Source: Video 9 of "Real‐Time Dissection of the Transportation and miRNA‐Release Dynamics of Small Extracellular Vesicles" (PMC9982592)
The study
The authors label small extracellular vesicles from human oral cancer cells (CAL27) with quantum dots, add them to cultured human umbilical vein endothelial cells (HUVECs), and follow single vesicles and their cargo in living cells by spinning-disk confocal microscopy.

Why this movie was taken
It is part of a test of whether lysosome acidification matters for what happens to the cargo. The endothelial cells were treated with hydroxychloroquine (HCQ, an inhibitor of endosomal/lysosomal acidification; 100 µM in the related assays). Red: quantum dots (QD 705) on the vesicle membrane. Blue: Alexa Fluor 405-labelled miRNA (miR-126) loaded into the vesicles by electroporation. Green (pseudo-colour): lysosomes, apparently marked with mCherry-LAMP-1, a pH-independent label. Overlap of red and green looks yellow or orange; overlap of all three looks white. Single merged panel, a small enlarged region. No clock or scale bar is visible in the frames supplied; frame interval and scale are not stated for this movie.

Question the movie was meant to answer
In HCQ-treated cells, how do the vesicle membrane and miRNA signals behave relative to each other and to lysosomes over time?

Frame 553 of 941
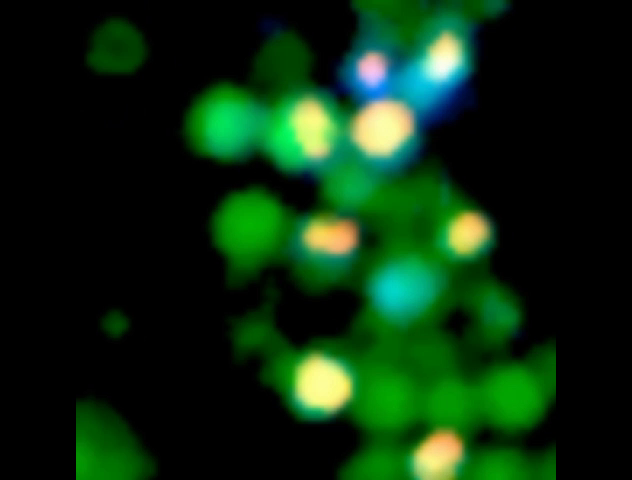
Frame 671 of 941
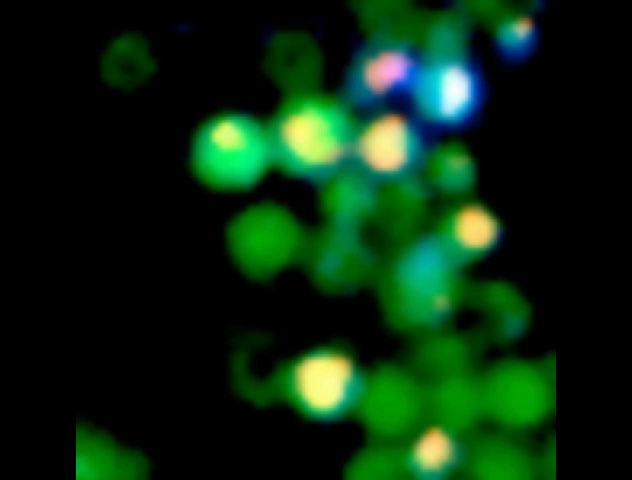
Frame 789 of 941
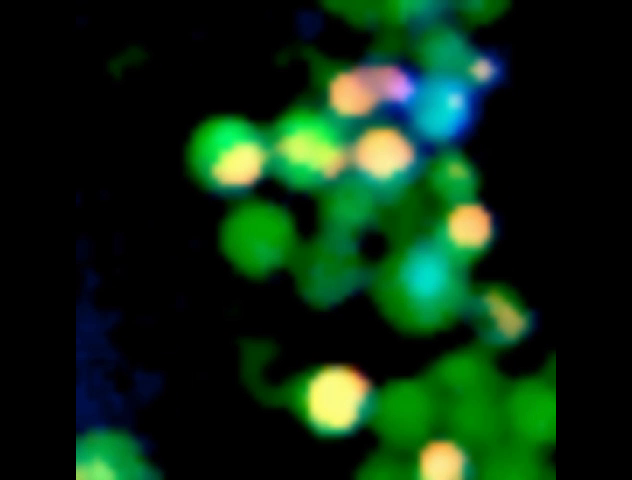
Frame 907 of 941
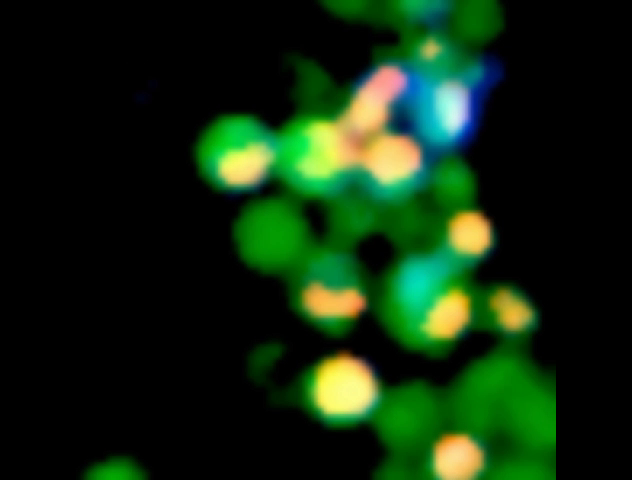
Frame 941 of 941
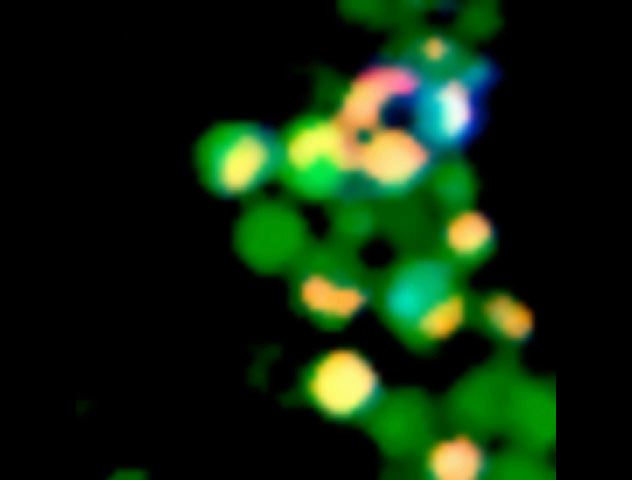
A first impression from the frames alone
MiRNA focus and membrane clump occupy different sides of what looks like one lysosome. Seen: this LAMP-1 body becomes strongly miRNA-positive with almost no membrane signal by 538. The miRNA gathers into a focus by 726-789. A quantum-dot clump appears at the opposite side at about 806 and remains to 941 without merging with the focus. Inference: miRNA may have separated from its vesicle membrane inside the lumen without leaving the lysosome, perhaps binding a different intraluminal material. That would be an intermediate state between intact vesicle and escape, and it contrasts with the outermost lysosome. Two stacked organelles, or a clump arriving in an attached lysosome, remain possible.

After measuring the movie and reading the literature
Vesicle RNA and membrane sit apart in lysosome
In one body in one movie of a drug-treated blood-vessel cell, microRNA dye and vesicle-membrane dye end up with their brightest parts side by side, but the membrane dye's apparent late arrival is at least partly a display effect and two overlapping lysosomes cannot be ruled out.

What cannot be tested comes first. The movie has one plane, no unclipped red channel and no probe of vesicle origin or RNA integrity. Whether this is one lysosome, and whether miRNA left its own vesicle there, stays open. The evidence is one body in one HCQ movie.

The paper says that blocking acidification keeps vesicle membrane (quantum dots) and miRNA together in lysosomes. The first reader saw miRNA on one side of a body and, after about frame 806, a membrane clump on the other.

The late arrangement is real. In 68 of 68 sampled frames from 807 the peaks lie a median 45 px apart, about 0.95 µm, against 4.6-6.4 px of channel offset in two nearby bodies. Separation is not complete: blue under the clump is about half its peak, much as in the neighbouring lysosome.

The arrival story fails as told. Red is clipped and flickers on in 12 of 120 sampled frames between 521 and 759. Fig 7f shows this body purple at 489.92 and 598.88 s, where the movie shows no red. That means membrane dye was present, but also that the signals then overlapped; they are apart only in the panels at 764 and 802 s. Three of four neighbouring regions brighten with the clump, one not surviving correction, and the adjacent lysosome does not. Defocus is therefore only part of a possible cause. The miRNA focus was compact from 521 and wandered, rather than gathering at 726-789.

One lysosome or two? Green dips only to 0.97 between the peaks, against 0.70 towards an attached neighbour, but simulated overlapping spheres give 0.94-0.98, and green may carry bleed-through. Against a single rigid body, the miRNA moves twice as much as the clump, and their steps agree in x only. I put one multiply loaded body at about 50% and two overlapping bodies at about 40%.

A similar offset appears without stated HCQ in one circled lysosome of Video S8, in 164 of 240 measurable frames, though the masks often overlap. The paper reads that as release. The nearest independent work I opened, PMC12217163, shows RNA and lipid of lipid nanoparticles segregating inside single endosomes.

What is left as new is small: an uncircled, undiscussed body in the authors' own Fig 7f that does not fit 'stable colocalization'. It suggests, without proving, that signal separation alone should not be scored as release. A z-stack with unclipped red and a resolved LAMP-1 membrane would decide.

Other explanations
(a) Two overlapping LAMP-1 bodies, one miRNA-rich, one QD-rich: about 40%. For: separate motion, which the first reader named as refuting; overlapping 55-px spheres at 45 px reproduce the green dip (0.94-0.98). Against: merely touching 45-px spheres would give 0.48-0.78 at blur up to 28 px (0.94 at 36 px); smooth common green outline; blue crescent.
(b) True arrival or fusion of a QD clump at about 806: about 10%, overlaps (a). For: 68/68 frames after against 12/120 before; adjacent lysosome did not brighten with it. Against: earlier flickers from 659 lie close to the later clump position (those at 539-543 do not); purple figure panels.
(c) Misregistration: under 3%; needed offset is 7-10 times the measured one and opposite in y.
(d) Free AF405, degraded or unencapsulated miRNA, or QDs off the membrane: untestable, compatible with one or two bodies.
(e) Separate blue-only and red-only cargo entering one lysosome: untestable.

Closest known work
PMC9982592 (source, opened in passages): side-by-side miRNA/QD signal in Fig S9c and Video S8 without stated HCQ, read as release; Fig 7f contains the present body, undiscussed. PMC12217163 (nearest independent paper, opened in passages): ionizable lipid and RNA of lipid nanoparticles segregate within single endosomes and between compartments, with resolved lumens; differs in being synthetic particles in HeLa cells. Left as new: only an undiscussed body in HCQ where natural-vesicle membrane and miRNA peaks end apart. Search results only, not opened: PMC10411645, PMC7156650, PMC13171887, PMC12949999. Six searches returned no title or abstract on this exact case, which is weak evidence of absence.

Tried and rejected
Red absence at 538-800 taken at face value: rejected (flickers, clipping, Fig 7f). Misregistration: too small. Co-motion of blue and red: inconclusive, x only. Green dip: does not discriminate, since overlapping spheres reproduce it. Pure defocus for the rise: only partly supported, adjacent lysosome not synchronous. S8 losing all red while blue stayed, as frame 200 seemed by eye: 0 such sampled frames, parallel dropped. Early offset at frames 101-401: fixed-field measurement may include an overlying lysosome, so weak. Not done: scoring offset in every other body of the field, and a distance-matched touching-lysosome control; call budget spent.

